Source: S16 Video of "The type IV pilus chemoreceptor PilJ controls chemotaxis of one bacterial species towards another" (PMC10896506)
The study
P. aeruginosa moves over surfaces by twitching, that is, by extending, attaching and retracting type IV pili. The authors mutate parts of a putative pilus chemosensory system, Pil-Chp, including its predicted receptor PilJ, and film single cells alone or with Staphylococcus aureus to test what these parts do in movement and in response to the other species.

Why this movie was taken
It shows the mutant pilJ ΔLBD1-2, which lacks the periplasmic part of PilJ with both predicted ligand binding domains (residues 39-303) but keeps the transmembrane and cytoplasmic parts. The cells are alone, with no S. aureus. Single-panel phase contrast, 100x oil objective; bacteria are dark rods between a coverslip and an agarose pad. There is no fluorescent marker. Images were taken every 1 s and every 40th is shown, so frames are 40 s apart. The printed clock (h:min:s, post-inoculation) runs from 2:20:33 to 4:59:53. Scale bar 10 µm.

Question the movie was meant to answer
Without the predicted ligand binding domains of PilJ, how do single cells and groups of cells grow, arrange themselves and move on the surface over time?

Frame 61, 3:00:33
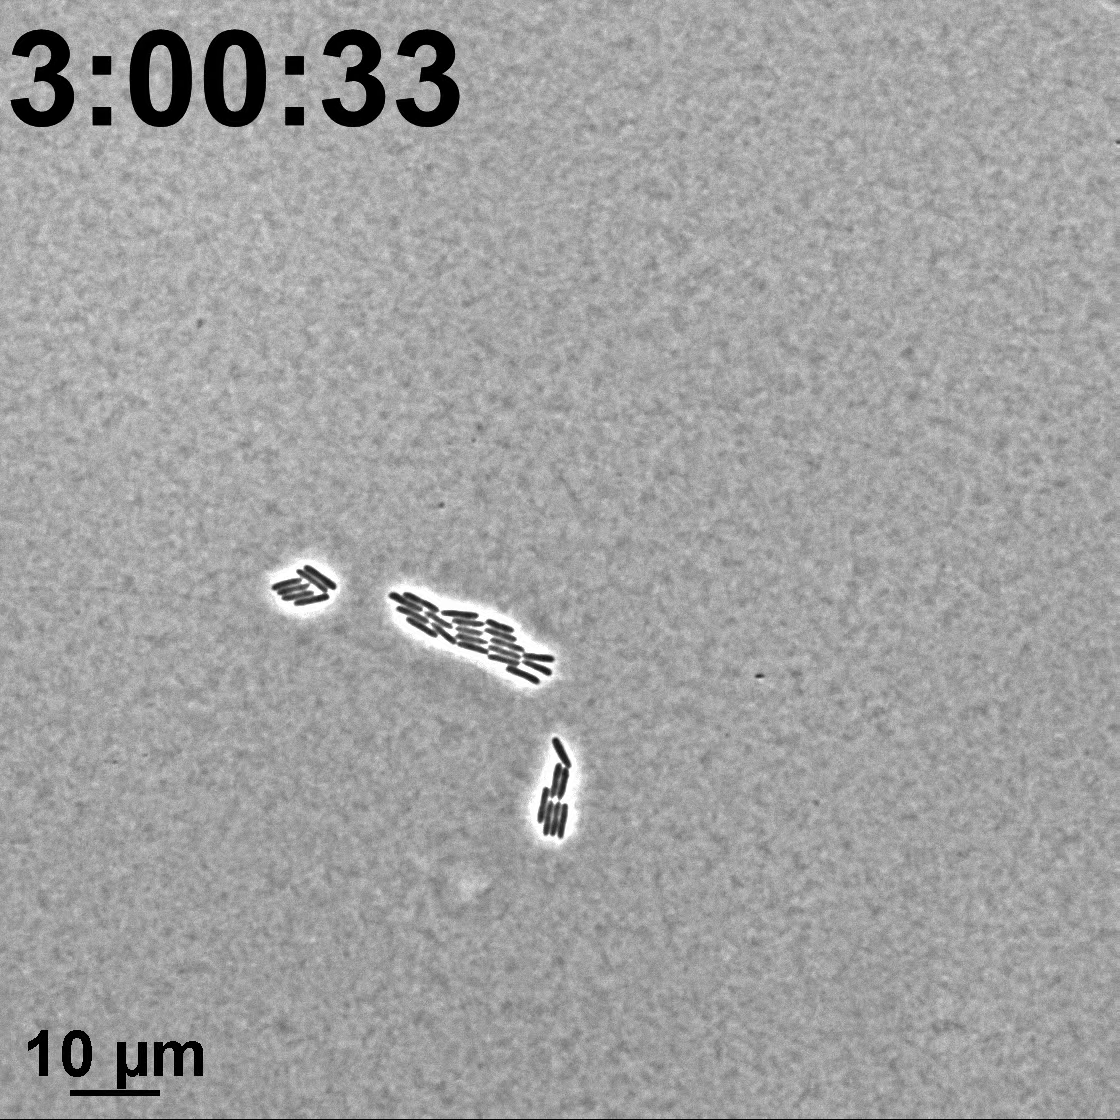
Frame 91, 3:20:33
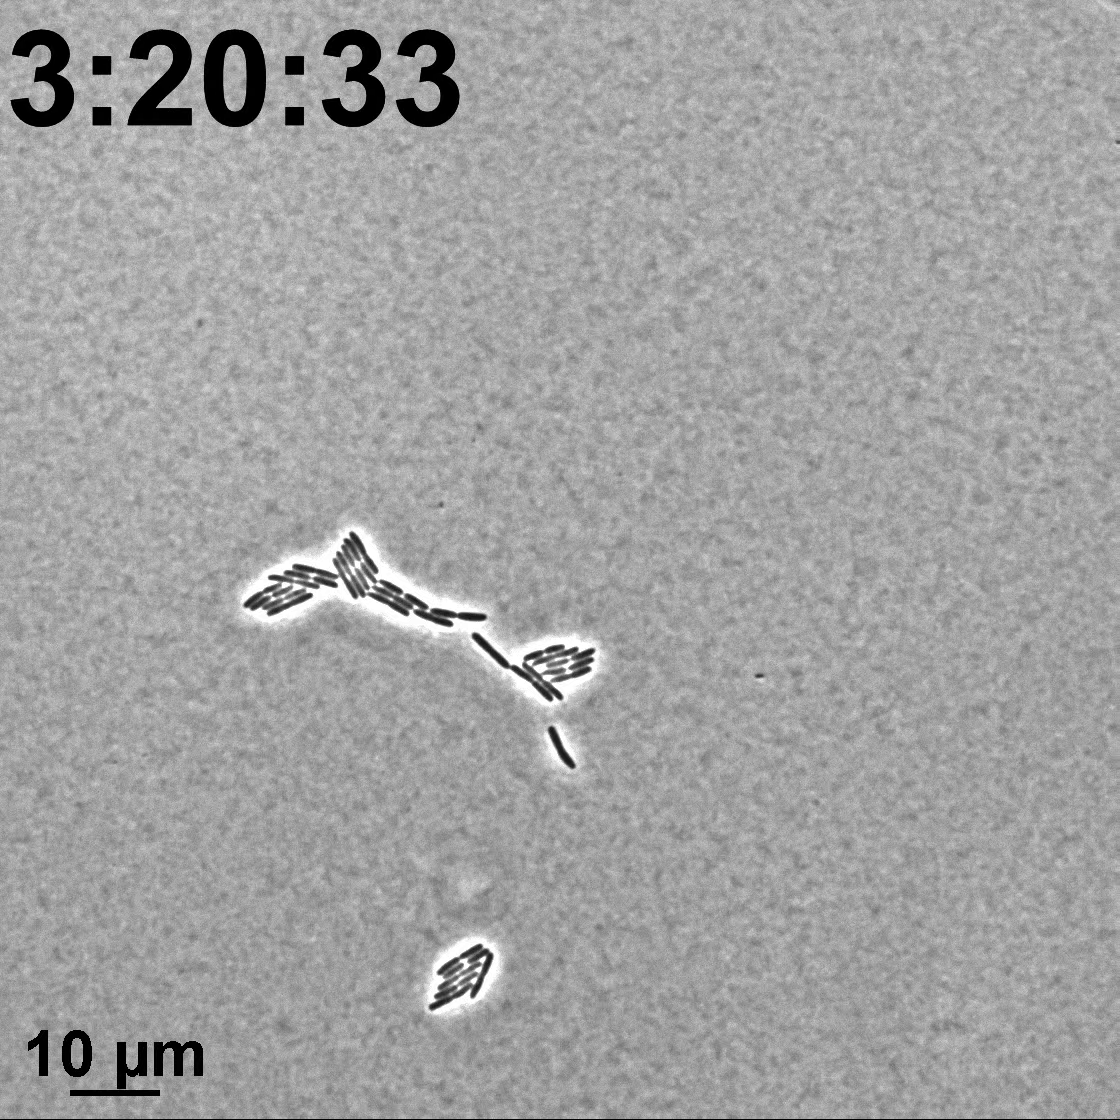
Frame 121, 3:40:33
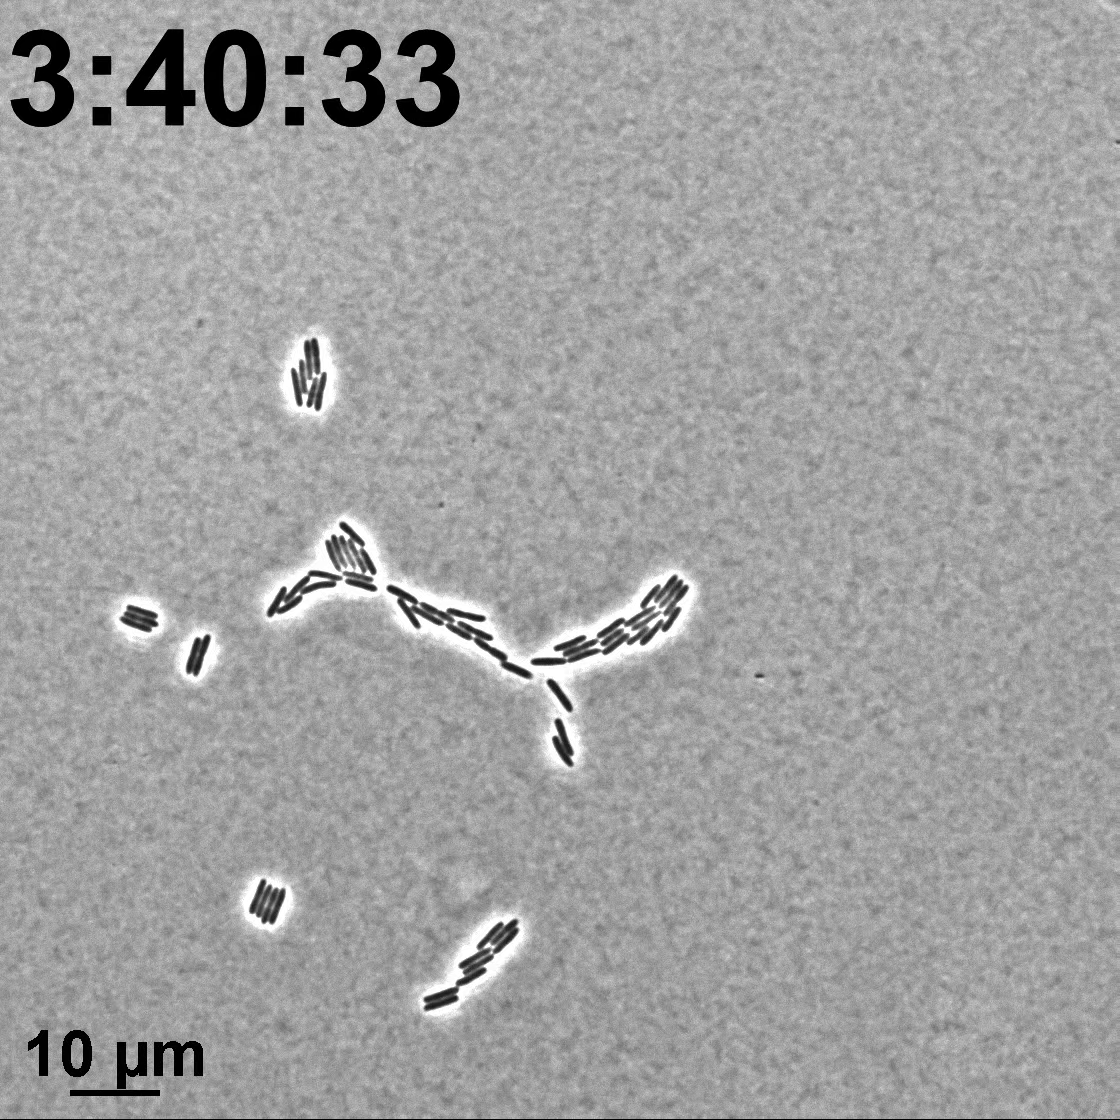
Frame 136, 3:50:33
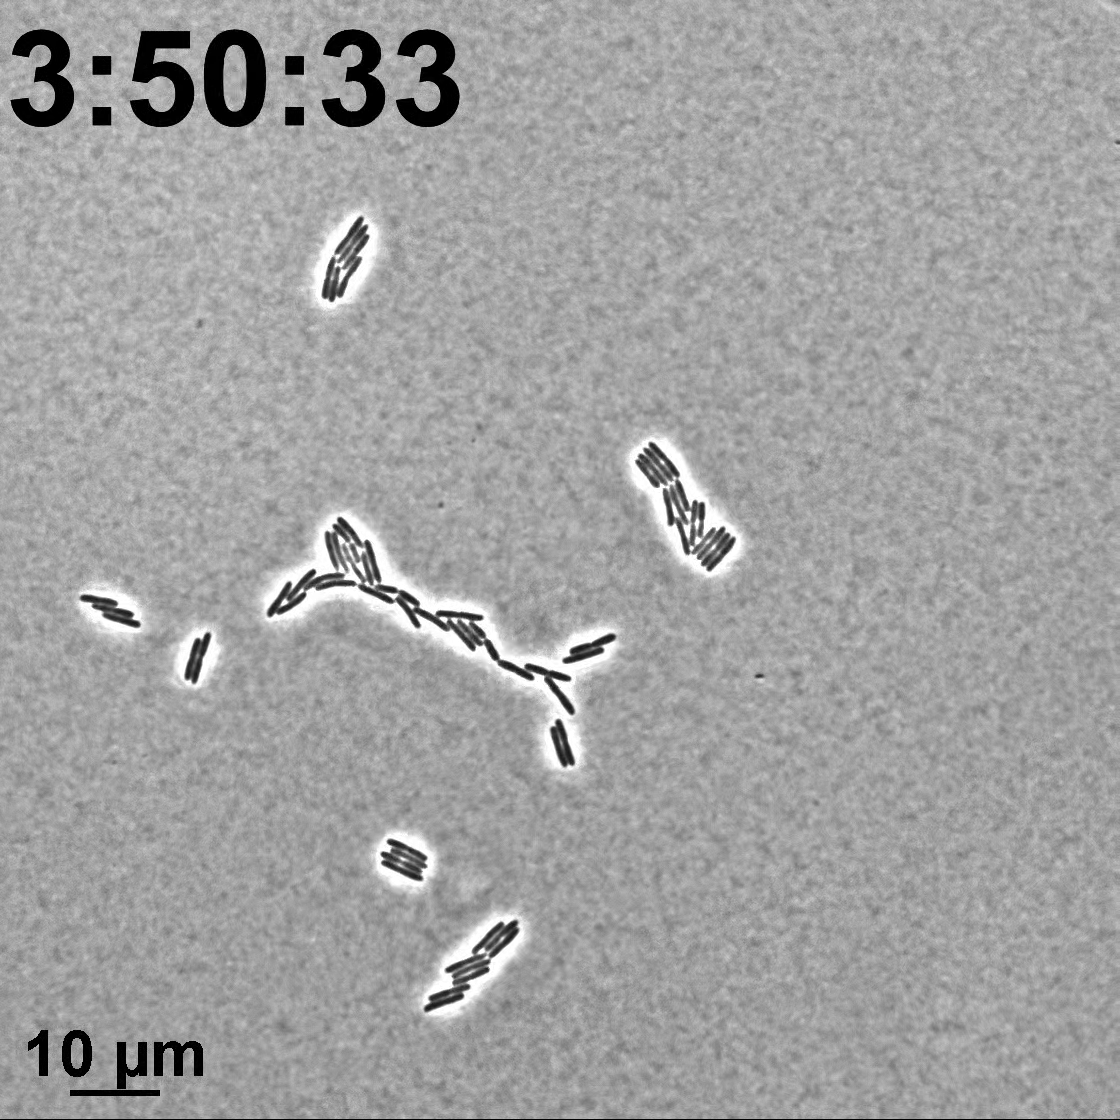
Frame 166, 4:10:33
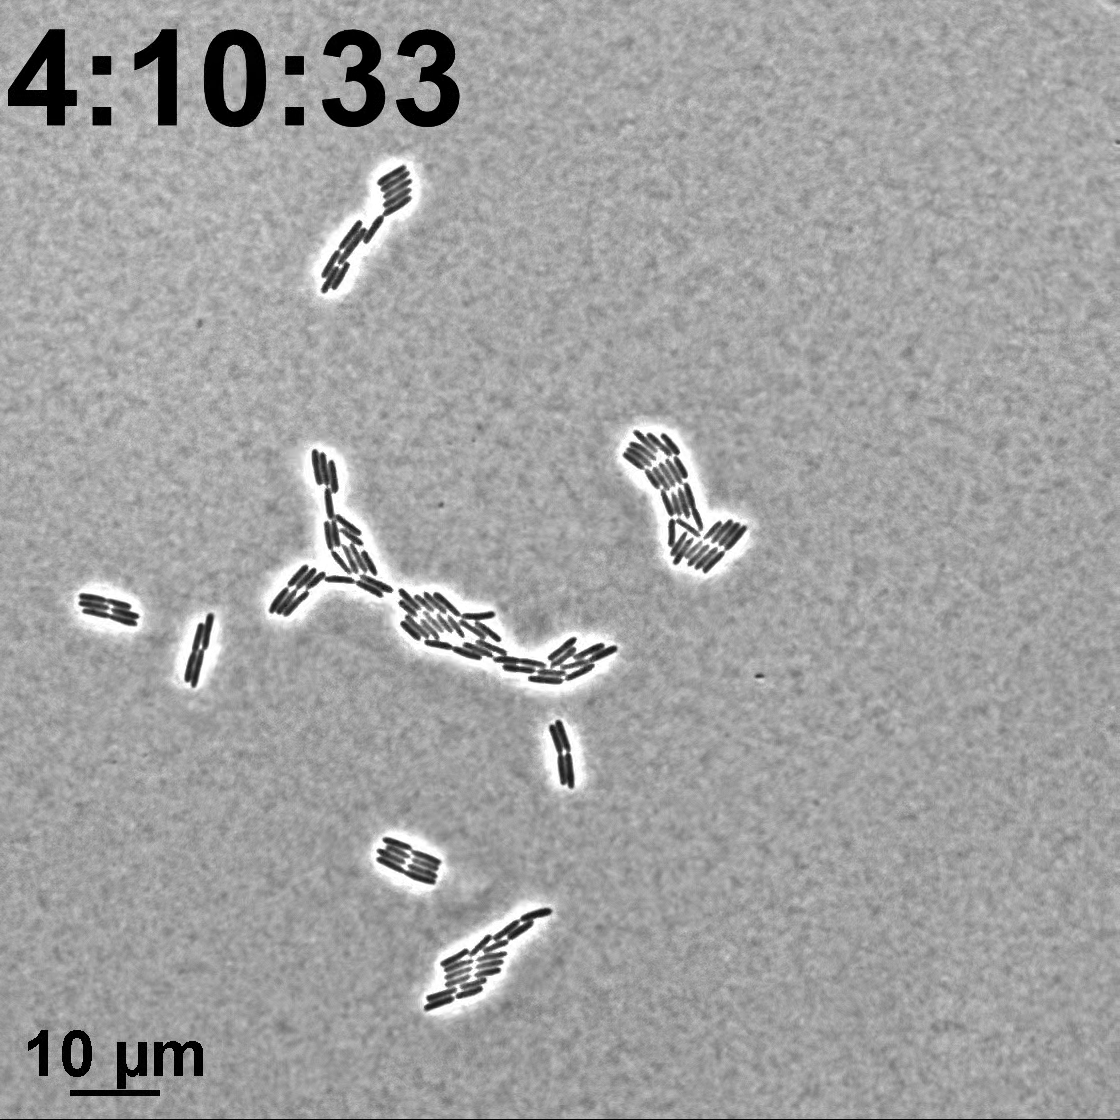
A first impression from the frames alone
Groups repeatedly travel along the same corridors, as if earlier packets left usable trails. Seen: a packet leaves the raft's upper arm for the distant upper position by about 3:38-3:50. A second arm takes nearly the same route at about 4:11-4:13. A raft fragment goes part of the way at about 4:27-4:28, a packet runs to the edge at about 4:30-4:31, and a chain strings out along it at about 4:53:53. The lower branch (from 4:23) and the streaming rods (4:50) likewise lie on the path taken by the first lower packet at about 3:00-3:09. Known: P. aeruginosa can follow furrows in agar and deposited matrix. Inference: routes may be remembered as grooves or secreted material, which would build the network without directional sensing through PilJ's periplasmic region. Main alternative: groups left at both ends make the straight line between them look preferred.

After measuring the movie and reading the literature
Bacterial packs prefer ground crossed by earlier packs
In this movie, 60 of 72 advances by packs of twitching bacteria that could reach either used or fresh ground went mostly onto used ground, where chance predicts about half, although the longest runs opened fresh ground.

Tests this claim still lacks: memory-free simulations, 1 s tracking, pad topography, matrix stains and a matrix mutant. None could be run here, so the cause is untested.

What is seen is route reuse. Twitching rods between glass and agarose leave their raft as packets. The field is stable to 0.4 px. On the curved upper route a packet leaves at frames 112-125, and about 30 minutes later another passes within 1 um of its centre line. A fragment and a packet follow at frames 192-197. The lower route is retraced at 186-226. One cited example, the chain near frame 231, lies up to 5 um off for part of its length.

Overlap alone proves little, because groups stand at both ends and rods point along the line. I turned each patch of newly entered ground about its departure point with all groups fixed. Where both kinds of ground were available, 60 of 72 patches were mostly on visited ground, against 52% expected; with no other group within 5 um, 24 of 30. With the departing cell's axis kept, the isolated set stayed at 24 of 30, against 55% expected. Reflection across the axis favoured the visited side 17 of 19 times, but only 7 of 8 when isolated (P 0.07) and 9 of 11 for ground vacated more than 8 frames before (P 0.07). The reader's test, excluding crossings between groups, is passed by rotation and not settled by reflection.

Much speaks against a strong trail. Most long runs open virgin ground: 73% of 26 patches reaching over 5 um, and only 5 of 201 patches are individually unusual. Steps are not longer on used ground, and are shorter in three of four movies. No reliable mark is visible.

S13 shows the isolated preference (32 of 37), though not by isolated reflection (11 of 16). S17, the same mutant with S. aureus, is weak when isolated (7 of 12), and S3 shows nothing beyond 2 um from other cells (n 16, 0.50 vs 0.55). Wild type was viewed, not measured, so nothing ties this to PilJ.

A lasting cue at the agarose interface is the leading inference, about even odds. Pulling between groups, aligned rods and a pre-existing channel remain. Age splits suggest persistence here but hardly in S13 (0.69 vs 0.60).

The paper describes groups moving in wide loops; I found no mention of route reuse. Trail and furrow following by this species is long known. What is left is a small count in a receptor mutant.

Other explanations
(1) Standing groups and pilus pulling between cells: 30% as main cause. For: within 2 um of another group patches were 0.82-0.90 visited, and in S3 this may be the whole effect. Against: excess beyond 5 um in the main movie (24 of 30) and S13 (32 of 37), though longer pili or chains are not excluded. (2) Rods left on the route stay aligned and move along their axis: 12% alone. For: isolated mirror tests, the cleanest test of this, are not significant (7 of 8; 11 of 16). Against: the axis null removes little of the excess (0.26 to 0.22; 0.29 to 0.23), but that null is loose in the main movie (90th percentile turn 158 degrees against 56 in S13). (3) Pre-existing pad relief or wetting channel that the first packet also followed: 8%; no test used here separates it from a made trail. (4) Drift, splicing, segmentation: not supported.

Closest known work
Nearest opened: PMC4306409 (review): rafts were proposed to make a trail that later cells prefer, and P. aeruginosa forges agar furrows guiding later cells. Same: species, pilus twitching between gel and glass or plastic, rafts then a trail network. Left as new here: a re-entry count with groups fixed, in small groups of pilJ mutants. It also describes Psl trail following on glass (Zhao 2013, cited there, not opened). PMC5253354 (opened): made furrows direct movement; not self-made trails. PMC10259483 (opened in part): matrix trails stained on stiff hydrogel; no re-entry test in the passages read. PMC7330051 (abstract only): simulated twitchers cluster and align; no trail mentioned in the abstract.

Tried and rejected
Visible trail in the background: none reproducible. First rotation test pooled patches with no visited ground in reach, diluting the difference to 0.09; restricted afterwards to patches whose null lies between 0.05 and 0.95, a rule that ignores the outcome but was chosen after seeing a check. First mirror script failed on syntax, rerun. Frame reversal dropped as non-diagnostic. Events within a movie are not fully independent: intervals resample 5-frame blocks, but mirror P values assume independence. Many subgroup splits, no multiplicity correction.

